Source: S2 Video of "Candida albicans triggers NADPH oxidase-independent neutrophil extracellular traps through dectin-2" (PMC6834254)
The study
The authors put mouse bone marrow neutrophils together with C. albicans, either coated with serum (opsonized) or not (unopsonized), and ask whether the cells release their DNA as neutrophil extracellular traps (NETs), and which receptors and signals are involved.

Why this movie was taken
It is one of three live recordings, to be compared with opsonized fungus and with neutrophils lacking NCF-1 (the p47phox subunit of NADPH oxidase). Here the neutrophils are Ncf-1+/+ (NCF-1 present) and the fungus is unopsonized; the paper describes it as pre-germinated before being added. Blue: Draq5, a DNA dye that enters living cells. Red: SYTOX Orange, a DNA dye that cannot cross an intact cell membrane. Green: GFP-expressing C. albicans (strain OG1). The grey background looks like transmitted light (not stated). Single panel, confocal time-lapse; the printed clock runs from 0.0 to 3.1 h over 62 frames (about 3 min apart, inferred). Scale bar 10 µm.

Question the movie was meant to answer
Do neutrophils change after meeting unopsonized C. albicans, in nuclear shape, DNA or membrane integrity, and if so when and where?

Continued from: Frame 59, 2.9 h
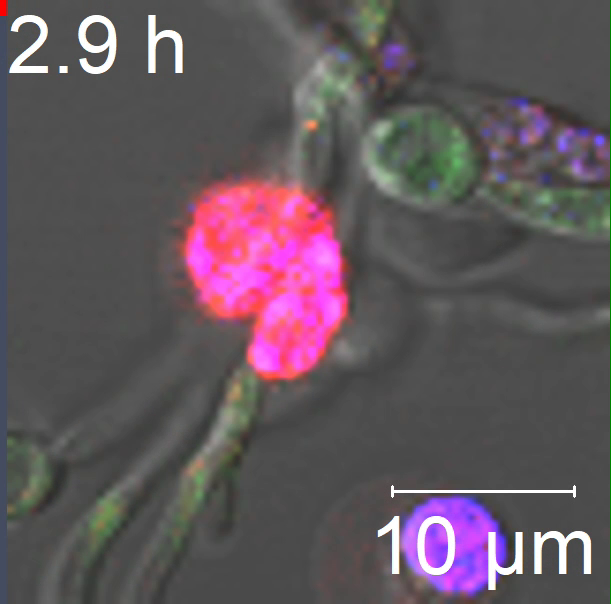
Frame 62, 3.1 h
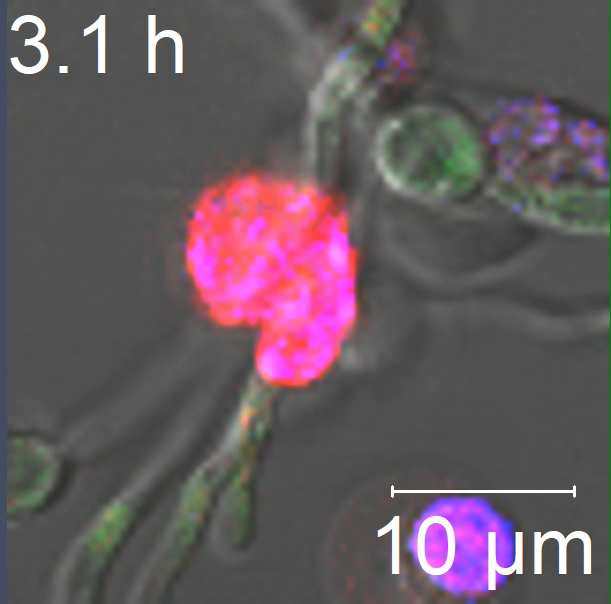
The dead neutrophil's nucleus ends the recording at its largest, about 2.4 h after its membrane failed, with its DNA still attached to the corpse. The upper lobe broadens and the horseshoe lengthens by roughly 0.5 µm, bringing its profile to about 81 µm², nearly three times that of the condensed nucleus at 0.8 h; only the last few minutes look level. Draq5 thins there and leaves more SYTOX Orange alone. Growth this large and sustained points to slow chromatin decondensation more than to focus, although Draq5 thinning alone could reflect competition between two DNA dyes. No strands reach the neighbouring hyphae, so a compact or unfinished NET is possible but release is not shown.

The lower neutrophil keeps its round, small nucleus while its SYTOX rises about another tenth, so its leak has progressed gradually to the end. Two of the neutrophils in this field have therefore lost membrane integrity.

The forked *Candida* regains GFP along its short arm, which supports the earlier view that it had tilted out of focus rather than retracted; its tip advances less than 0.5 µm beyond drift. The upper yeast's GFP gathers on one side of a dark centre, probably cytoplasm displaced by its vacuole. The neutrophil now beside that yeast, the former speckled neighbour, still has only weak SYTOX specks.

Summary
Unopsonized *Candida* can be recognised by neutrophil receptors that bind its wall directly; the movie does not identify which act here. By 0.1-0.2 h the upper neutrophil's Draq5-stained nucleus bends around a fungus. At 0.4 h the central neutrophil crawls onto a joined pair and partly envelops it; by 0.5 h a germ tube reaches its edge. SYTOX Orange enters its nucleus at 0.6 h and stains nearly all its DNA by about 0.7 h, as the looped nucleus closes into two smooth masses and its membrane probably balloons.

The nucleus then swells for the rest of the recording: its SYTOX-stained profile covers about 29 µm² at 0.8 h, 36 µm² at 1.4 h, 50 µm² at 2.1 h, 65 µm² at 2.7 h and 81 µm² at 3.1 h. Focus disturbs it between 1.5 and 2.0 h, but sustained growth on this scale is hard to explain by focus alone, so the chromatin probably decondenses slowly. Mottled Draq5 is weaker evidence, because it fluctuates with focus and may compete with SYTOX for DNA. The lower neutrophil blebs from about 0.9 h and gains SYTOX gradually from about 1.2 h to the end. The upper neutrophil and its neighbour keep only weak specks. Hyphae keep growing throughout.

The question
The movie answers partly. One neutrophil clearly changes after contact: its membrane fails at 0.6-0.7 h, beside the fungus; its nucleus first compacts (0.8 h), then swells almost threefold in profile and merges into one mass. A second, with no visible fungus on it, loses membrane integrity slowly while its nucleus shrinks. Swollen, SYTOX-stained DNA is compatible with an early or compact NET, so my repeated preference for simple lysis was too firm. Yet no strands spread over the hyphae, and no NET protein is labelled, so release is unproven. In the companion recording with opsonized fungus, by contrast, a SYTOX-stained nucleus spreads at about 1.8 h into a fading cloud roughly 12 µm wide. With NCF-1 absent and unopsonized fungus, a stained nucleus swells slowly without such a cloud, much as here. One field and one focal plane per condition cannot show how common this is, nor what opsonins or NCF-1 contribute.

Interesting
1. Membrane failure precedes nuclear swelling. In human neutrophils given PMA, chromatin swells first and plasma-membrane rupture follows about an hour later [PMC6138659]. Here the chromatin may unpack in an already leaky cell, through enzymes or passive hydration; dye entry may also mark small pores rather than full rupture. I am fairly sure of the order in this cell. Z-stacks with a membrane marker, citrullinated histone and elastase staining, and PAD4 or protease inhibitors would test it.

2. A germ tube reaches the central neutrophil's edge shortly before SYTOX enters, and hyphae keep growing afterward. Hyphal stretching or the toxin candidalysin might help kill the cell; in human neutrophils candidalysin alone yields DNA structures more compact and less fibrous than classical NETs [PMC10626426], which would suit this swollen but coherent nucleus. The timing is suggestive, the cause a guess. Yeast-locked and *ece1* mutants, or killed hyphae, would separate these.

3. The lower neutrophil's nucleus becomes rounder and narrower (about 7 to 6 µm) as its balloon widens and SYTOX rises over about 2 h. Ageing-related death, perhaps apoptosis with late leakage, could explain this, but a neutrophil in the opsonized recording also showed a membrane balloon and gradual SYTOX entry before its DNA dispersed, so this could be an earlier stage of the same process. Part of the cell lies outside the field, so fungal contact cannot be excluded. Annexin V, caspase reporters, longer recording and fungus-free controls would test it.

